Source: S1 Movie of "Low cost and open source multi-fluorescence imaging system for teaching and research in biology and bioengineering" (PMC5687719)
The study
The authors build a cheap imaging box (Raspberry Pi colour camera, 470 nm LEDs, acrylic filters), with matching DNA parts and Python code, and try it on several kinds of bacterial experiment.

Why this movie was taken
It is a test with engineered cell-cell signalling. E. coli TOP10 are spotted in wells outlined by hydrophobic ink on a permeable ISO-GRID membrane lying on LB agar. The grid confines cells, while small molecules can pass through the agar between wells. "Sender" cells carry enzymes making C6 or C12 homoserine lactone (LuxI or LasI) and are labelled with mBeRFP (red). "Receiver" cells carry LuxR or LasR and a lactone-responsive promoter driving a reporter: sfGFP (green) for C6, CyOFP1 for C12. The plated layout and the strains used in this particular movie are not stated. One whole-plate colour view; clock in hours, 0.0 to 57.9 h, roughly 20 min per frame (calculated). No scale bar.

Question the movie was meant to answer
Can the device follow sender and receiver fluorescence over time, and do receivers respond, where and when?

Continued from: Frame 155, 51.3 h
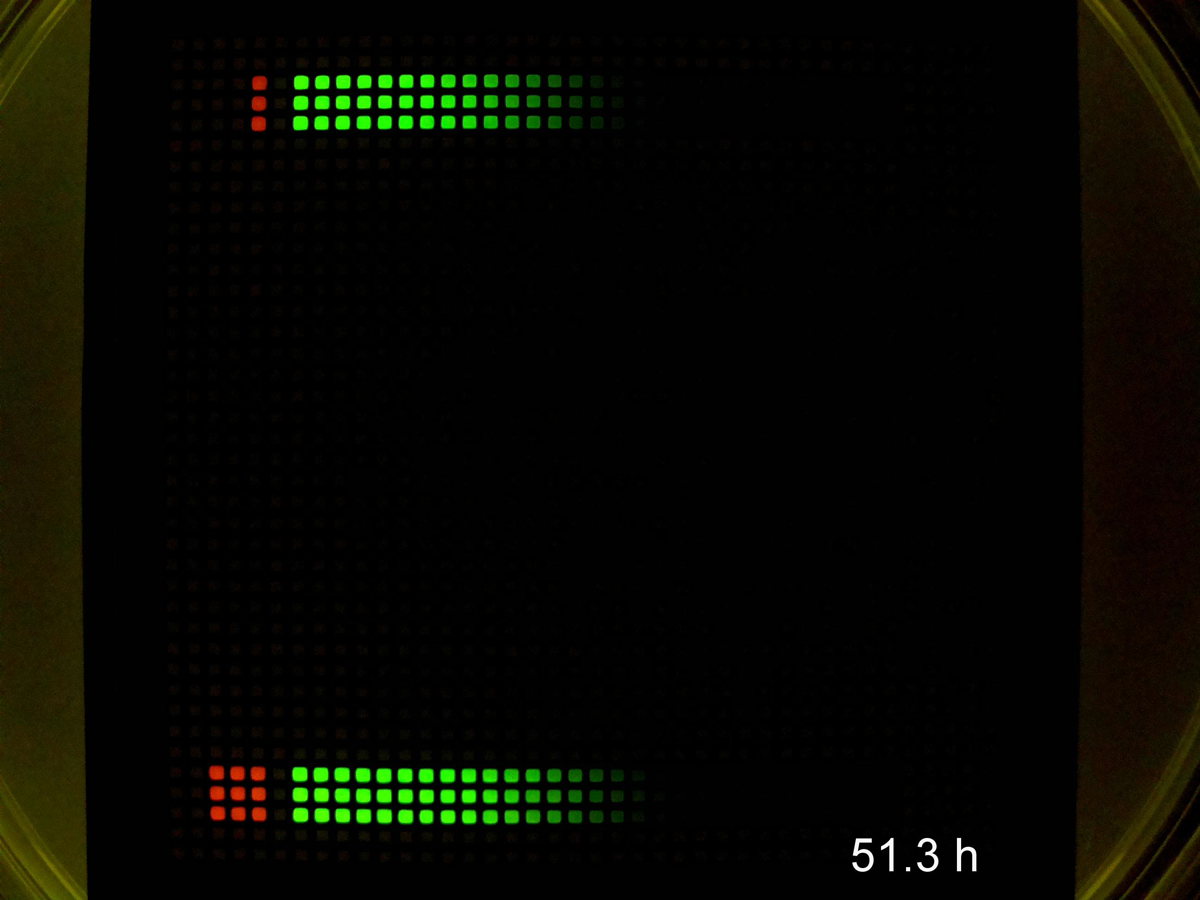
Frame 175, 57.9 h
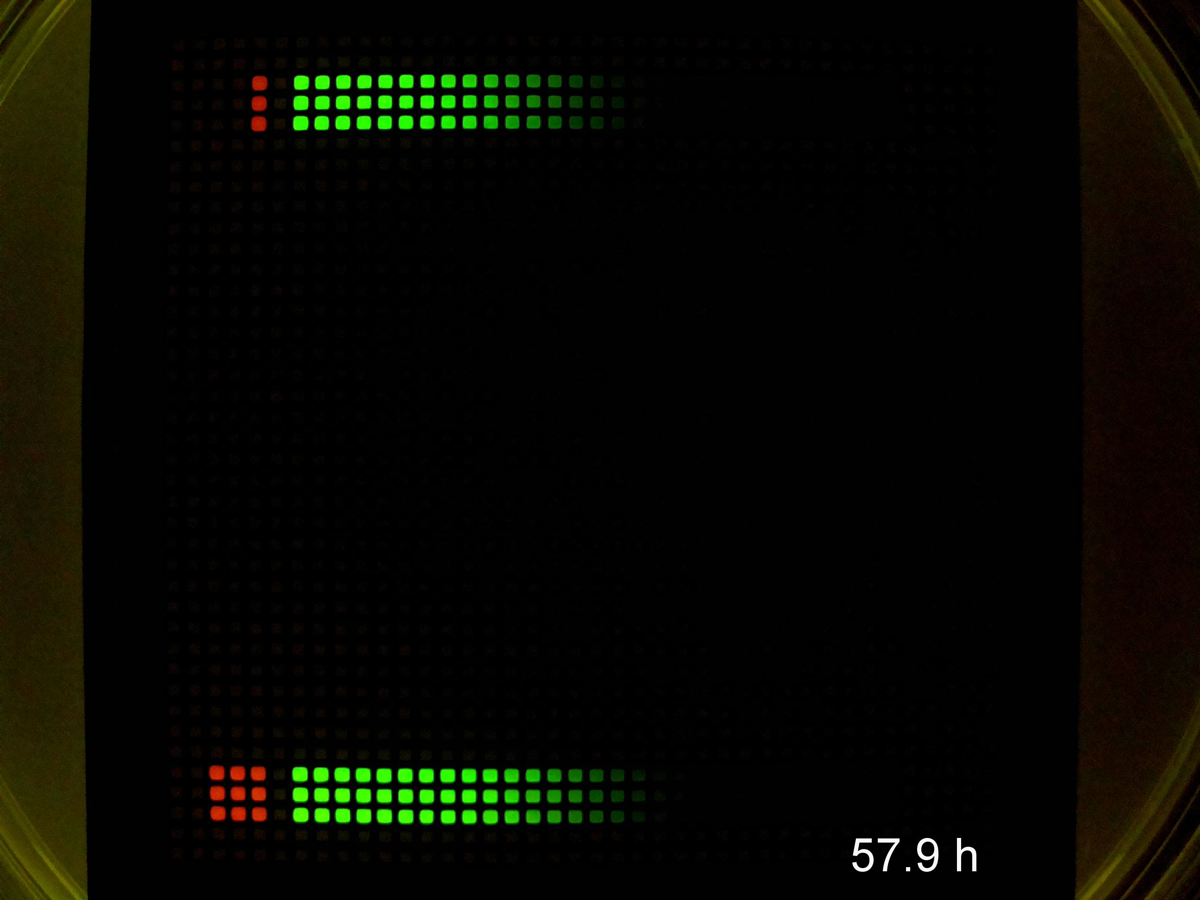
Receivers at the edge are still slowly accumulating sfGFP at almost 58 h, but recruitment has nearly stalled. Beside the three-well senders the seventeenth column is slightly clearer, with no convincing eighteenth. Beside the nine-well group the eighteenth is now faint and a nineteenth is at the limit of detection, so its lead is one to two columns. Mid-row columns are nearly flat beside the three-well senders and brighten slightly beside the nine, while near columns and sender mBeRFP hold to within a few per cent. This supports a late brake, with ageing receivers a likely part of it and weaker lactone supply or lactone loss still possible.

Over the whole movie, receivers respond from about 9 h, nearest senders first, as a diffusing signal predicts. Threefold more sender wells extend the reach only modestly, probably because the extra wells lie farther from the receivers and lactone thins steeply with distance. No CyOFP1-like response appears, so C12 signalling is not shown here.

The darkened, unlit wells now outline where the receiver rows end: about the twenty-ninth column, some ten columns beyond the front. These receivers have probably been grown for more than a day without detectable sfGFP, so they serve as a built-in uninduced control and argue that promoter leak is negligible on this scale.

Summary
Engineered E. coli, confined to wells on a membrane over LB agar, talk through a lactone that diffuses through the agar. Senders make it and carry mBeRFP. In receivers it binds its regulator and switches on the reporter, whose colour balance matches the study's sfGFP colonies and not its CyOFP1 colonies, so the pair is probably C6/LuxR.

Sender mBeRFP was barely detectable at 0 h in a nine-well block and a three-well line, rose above all neighbouring wells by 1 to 2 h, and largely levelled off by 29 h. The nearest receivers became detectable at about 8.7 h, across a one-well gap. The response then spread column by column, to the fifth or sixth by 14.7 h and the thirteenth or fourteenth by 29.3 h. It slowed to reach about the sixteenth or seventeenth by 44.0 h and the seventeenth to nineteenth by 57.9 h. Receivers behind the front brightened, but wells at mid-range slowed while still below the plateau. Nearer wells held a plateau, consistent with stable protein or camera clipping. Beyond the front, unlit wells of the same rows darkened from about 11 to 15 h onward, out to about the twenty-ninth column, probably because receivers grew there without being induced.

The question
The movie answers the question clearly for one signalling pair and partly overall. The device follows mBeRFP and sfGFP in separate wells for 58 h, and receivers respond from about 9 h, nearest the senders first. The 14.7 h frame shows the graded decline with distance, and the 29.3, 44.0 and 57.9 h frames show its spread and slowing. The darkened but unlit wells, clear from 29.3 h, act as uninduced receivers: they argue against promoter leak and against late plating or growth as the cause of the order. Together this strongly supports a diffusing signal. However, no CyOFP1-like response appears, there is no receiver row without a sender, and the nearest wells may be clipped, so C12 signalling and true dose remain unresolved.

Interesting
First, recruitment slows more than simple diffusion scaling suggests. Beside the three-well senders, squared front distance grew by roughly 145, 85 and 40 squared well spacings between 14.7, 29.3, 44.0 and 57.9 h. Mid-row wells slowed too, although they sit closer to the senders and should hold more lactone. In the study's companion plate, with four senders and receivers in four arms, half-bright wells stop brightening after about 33 h while the dim edge still creeps outward. Fading receiver synthesis therefore probably contributes; I am moderately confident, and lactone loss or waning output could add to it. Fresh receivers spotted late, purified lactone and buffered agar would separate these.

Second, threefold more sender wells gained only one or two columns. The extra wells lie farther from the receivers, and nutrient competition may limit each well's output; the small lead is fairly convincing, its cause is not. Varying sender number at fixed distance, with lactone measured in the agar, would test this.

Third, the exposed agar and empty wells dim while sender mBeRFP holds steady. Blue light may be bleaching LB flavins, which could generate reactive oxygen and stress cells; this is a guess, since drying or camera settings could contribute. Cell-free plates and different light doses would test it.

